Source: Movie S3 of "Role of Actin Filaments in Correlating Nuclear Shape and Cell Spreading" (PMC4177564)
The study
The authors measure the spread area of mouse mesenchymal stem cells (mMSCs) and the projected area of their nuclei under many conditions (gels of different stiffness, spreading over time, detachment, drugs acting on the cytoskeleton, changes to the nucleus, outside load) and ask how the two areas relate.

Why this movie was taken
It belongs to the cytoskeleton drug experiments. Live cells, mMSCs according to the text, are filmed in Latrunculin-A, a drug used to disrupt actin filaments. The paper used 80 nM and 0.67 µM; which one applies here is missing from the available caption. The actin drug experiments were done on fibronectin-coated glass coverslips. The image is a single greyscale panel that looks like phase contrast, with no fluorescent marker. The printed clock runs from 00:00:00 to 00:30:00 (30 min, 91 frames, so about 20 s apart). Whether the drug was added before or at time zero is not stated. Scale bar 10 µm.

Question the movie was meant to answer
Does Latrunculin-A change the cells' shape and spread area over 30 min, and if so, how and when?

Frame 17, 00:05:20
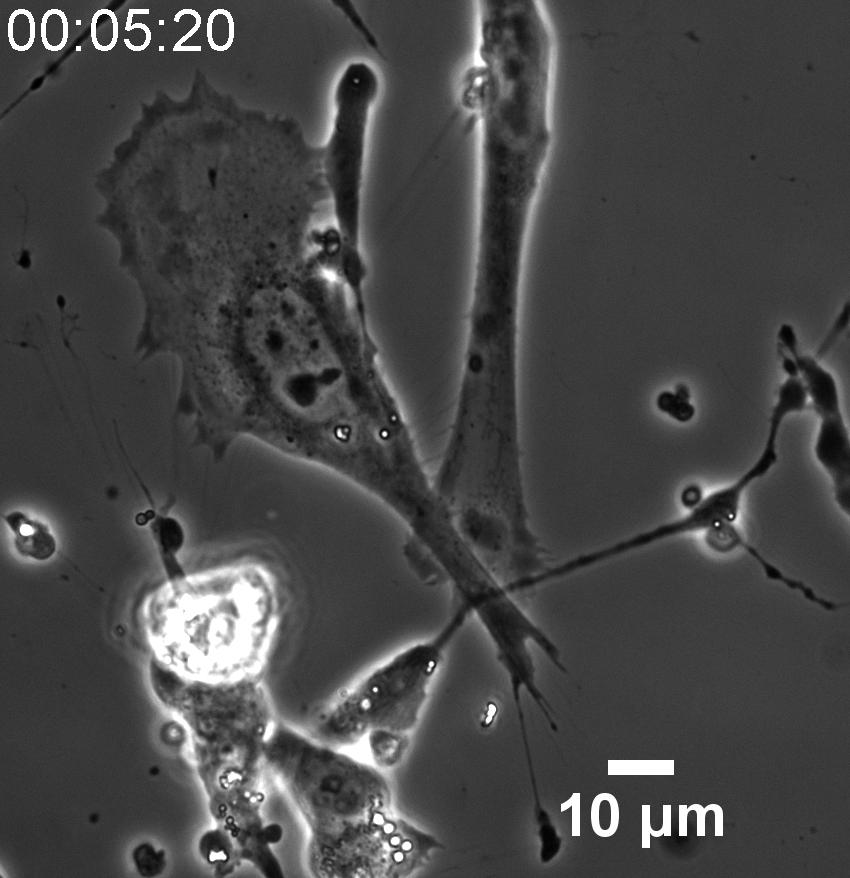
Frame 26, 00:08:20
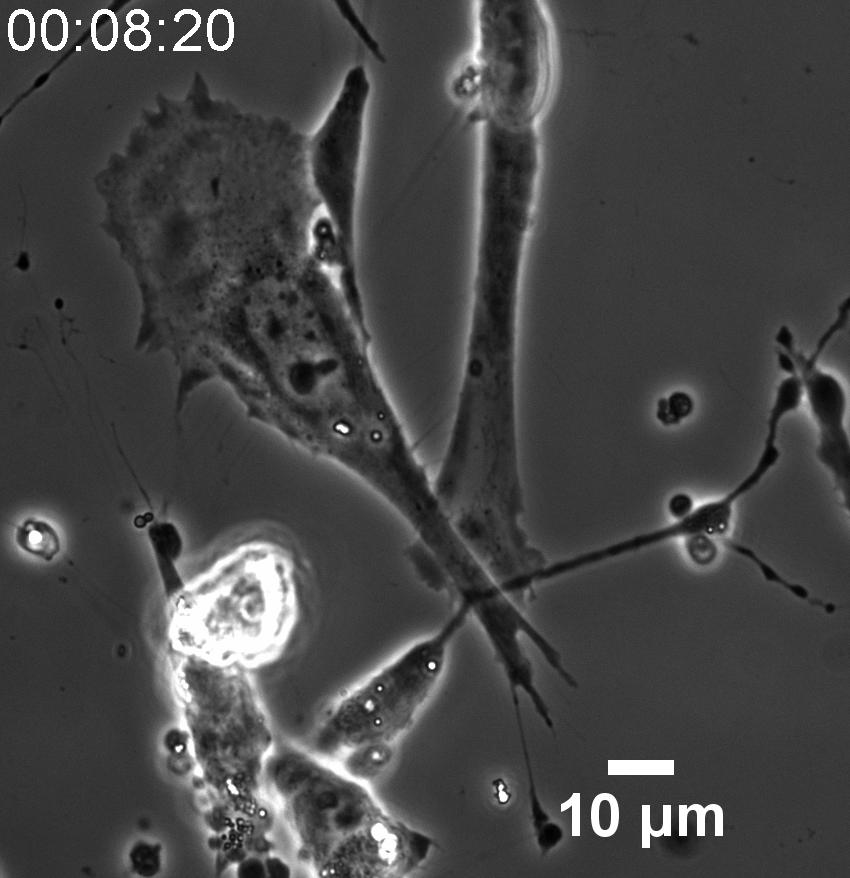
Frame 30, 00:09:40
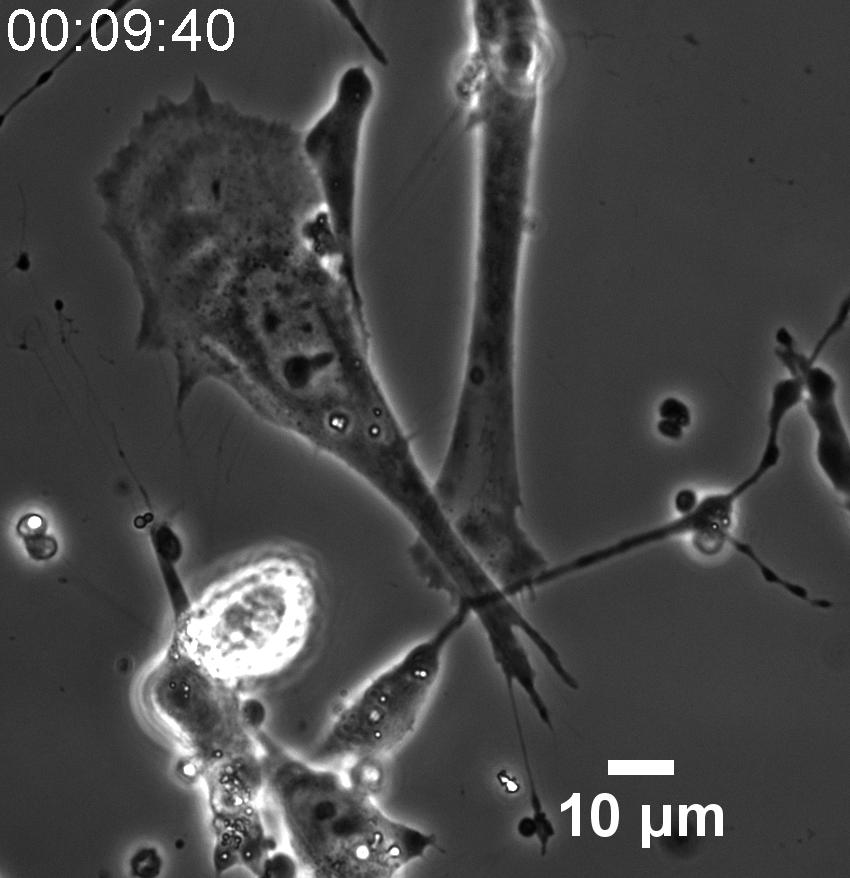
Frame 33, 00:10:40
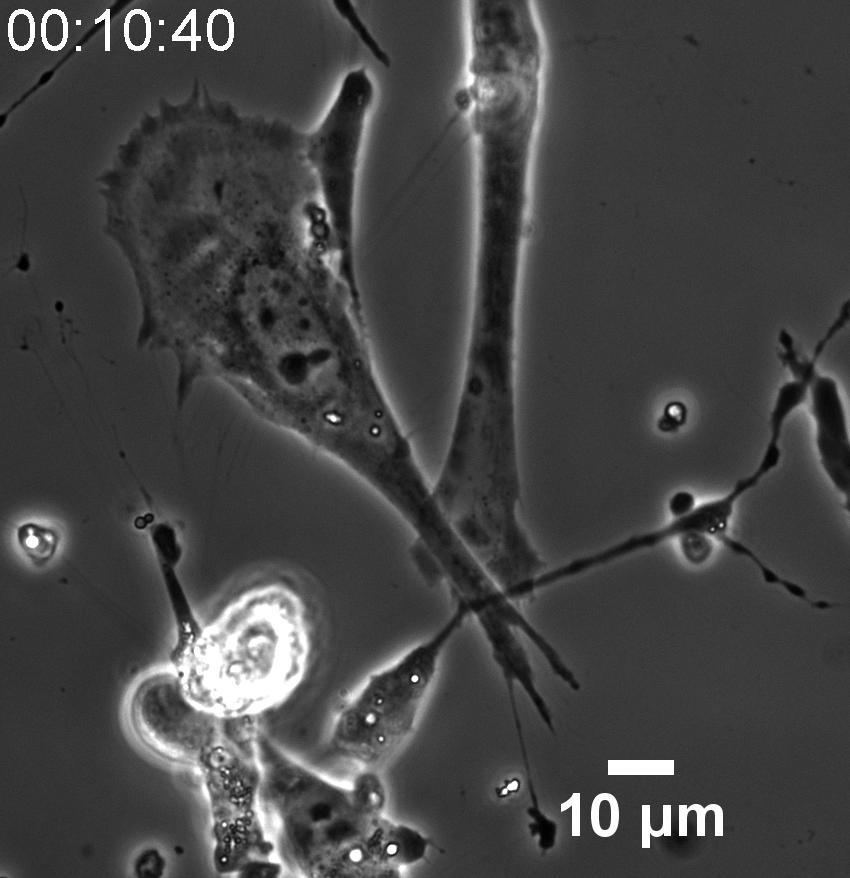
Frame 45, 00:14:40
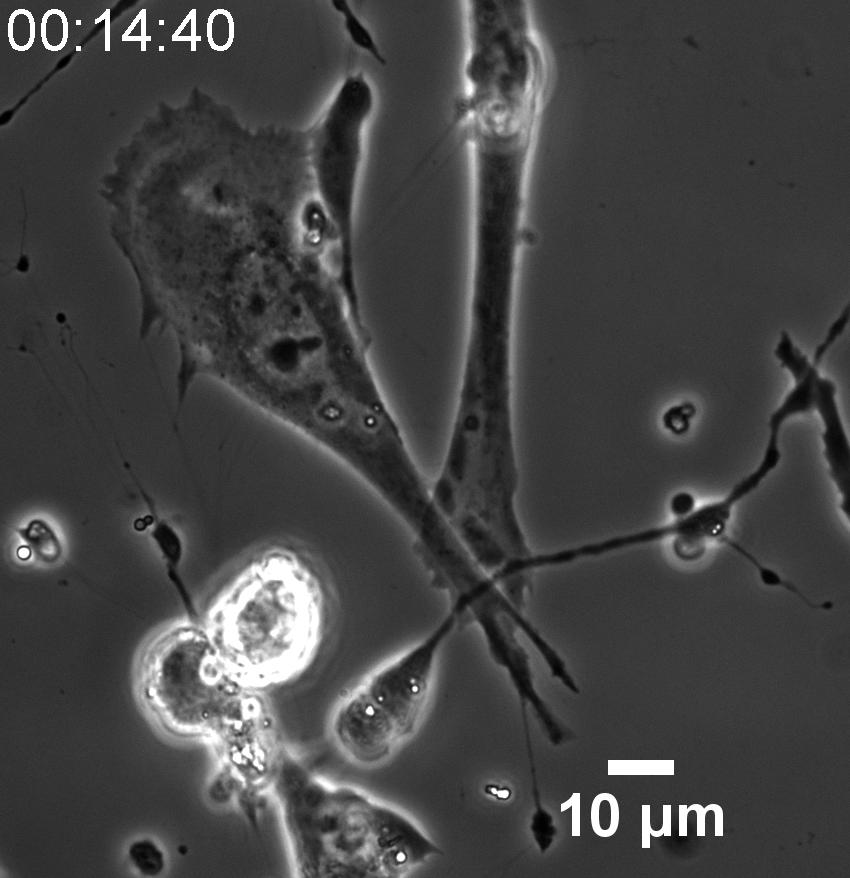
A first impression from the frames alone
Nucleus and the organelles behind it travel frontward together while the leading edge recedes. The frames show the nucleus moving more than 10 µm toward the front (about 14 µm in my earlier estimate) while the front loses ground. The refractile bodies on the tail side follow, covering roughly 10 µm by eye. The contents therefore shift as a block, which argues against a pull acting only on the nucleus. Inference: possible causes are contraction of the narrow rear pushing contents forward, release of actin retrograde flow that normally holds the nucleus rearward, or microtubule or intermediate-filament forces left unopposed. The tail has already withdrawn before most of the movement, so tail detachment is not a simultaneous trigger.

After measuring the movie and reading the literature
Nucleus slides to middle as drugged cell shrinks
In the one stem cell that could be measured in a film with an actin-disrupting drug, the nucleus slid about 14 micrometres from the back of the shrinking cell body to its middle while the front drew back, but without an undrugged cell we cannot say that the drug caused it.

One cell, no vehicle control: nothing here can tie the motion to Latrunculin-A or to a mechanism. None of the four other movies has the drug or its vehicle.

The movement itself is real. In the largest spread cell (1 of 1 measurable) two nucleoli travel 14.1 and 14.5 um toward the broad front, 13 um of it between frames 17 and 75. Tracking without template updating gives the same path, and a tail remnant on the glass is still over frames 51-91. Earlier substrate shifts are at most about 2.4 um. The front edge recedes about 7.5 um by frame 75.

The block does not hold. Displacement peaks at the nucleus, fades toward the tail and reverses in the lamella ahead; the refractile bodies lag the nucleus by 3-6 um. This is convergence from both sides, and it is also what a pulled nucleus dragging its surroundings would give, so a pull on the nucleus is not excluded. Tail texture moved forward 2-3 um in the first five minutes, then hardly at all, though slow sliding in a uniform tail could be missed. Tail withdrawal does precede most of the movement, as the reader said.

The outlines add a destination. The nucleus starts 17.5 um behind the centroid of the spread front body and is 1.7 um from it at frame 75, robust to redrawing. Counting the whole tail it overshoots by 2.9 um. The width at its old site halves.

I favour recentring as the outline collapses, at about 55%. Several measurements go against a simple version. Between frames 33 and 75 the front recedes about 2 um while the nucleus advances about 9. The front still retreats after the nucleus stops. Lamellar contents flow rearward throughout, so actin flow has not plainly ceased. A trypsinised cell shows no recentring: its offset rises from 3.4 to 5.0 um, and in S5 one of two nuclei appears to stay off centre.

Precedent is close. Fibroblast nuclei stay near the centroid unless actin flow carries them back (PMC8043254), and nuclear surfaces follow neighbouring boundaries (PMC8730821). What is left is one live trajectory under the drug. The source paper reports and plots areas only in the passages and figure opened; the images of S7 and S9 were refused and S8 was not tried.

A vehicle control and several cells with eccentric nuclei are needed before the drug can be named as the cause; nocodazole would then test the force.

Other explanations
Rivals overlap; likelihoods need not sum to one. 1. Tail contraction pushes contents (15% as main cause): tail texture moved +2 to +2.7 um in frames 1-17, but -0.6 to +0.4 um at 24-40 um behind in frames 17-33, and about 0 at the far tail later. Weakness: flow along a uniform narrow tail is hard to track, so slow sliding could be missed; contraction of the cone just behind the nucleus is not excluded. 2. Pull on the nucleus from ahead by microtubules, residual actomyosin or intermediate filaments (25%): displacement peaks at the nucleus and fades behind, as a pull through viscous cytoplasm would give, so the first reader's argument against it fails; nothing tests it directly. 3. Motion unrelated to the drug, such as spontaneous repolarisation (30%): no vehicle cell, so untested; the retreating front is weak evidence against. 4. Stage drift (under 2%): remnant fixed in frames 51-91, opposite motions in one cell. 5. Tracker drift (under 2%): fixed and updated templates agree. 6. Nuclear rounding or turning (about 5%): two nucleoli move nearly equally.

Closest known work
NEAREST, opened at search hits: PMC8043254: fibroblast nuclei stay near the cell centroid unless actin retrograde flow, dorsal cables and the LINC complex move them rearward; depletion prevents displacement. Same: centroid as default, actin as the rearward mover. Differs: no Lat-A hit was returned; prevention, not live return. What is left as new: one live trajectory of an eccentric nucleus becoming central during Lat-A retraction, with a converging flow profile. PMC8730821 (opened): nuclear surface follows adjacent moving boundaries and stops with them. Same: coupling of contents to outline. Differs: shape rather than transport; here the nucleus stops while the front still retreats. PMC7295813 (listing only): actomyosin tug-of-war sets position in extract droplets. PMC7463699 (listing only): rear nuclear placement in spreading fibroblasts. None of 10 title/abstract searches surfaced live recentring in Lat-A; closed literature was not reachable.

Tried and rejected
Phase correlation of background crops: uninformative ('right' 0, possibly camera-fixed; 'left' ran away with moving cells). First-frame templates on debris scored poorly; replaced by the tail remnant from frame 51 and by eye. 'fixedknob' track jumped to another cell, discarded. Automatic segmentation not attempted, because lamella and background have like brightness; hand outlines with jitter used instead. Rigid block rejected. My earlier statement that nuclear arrest matches the end of retraction is withdrawn: the kymograph front still moves afterwards. My earlier statement that S1, S4 and S5 nuclei are all central is withdrawn as unmeasured.

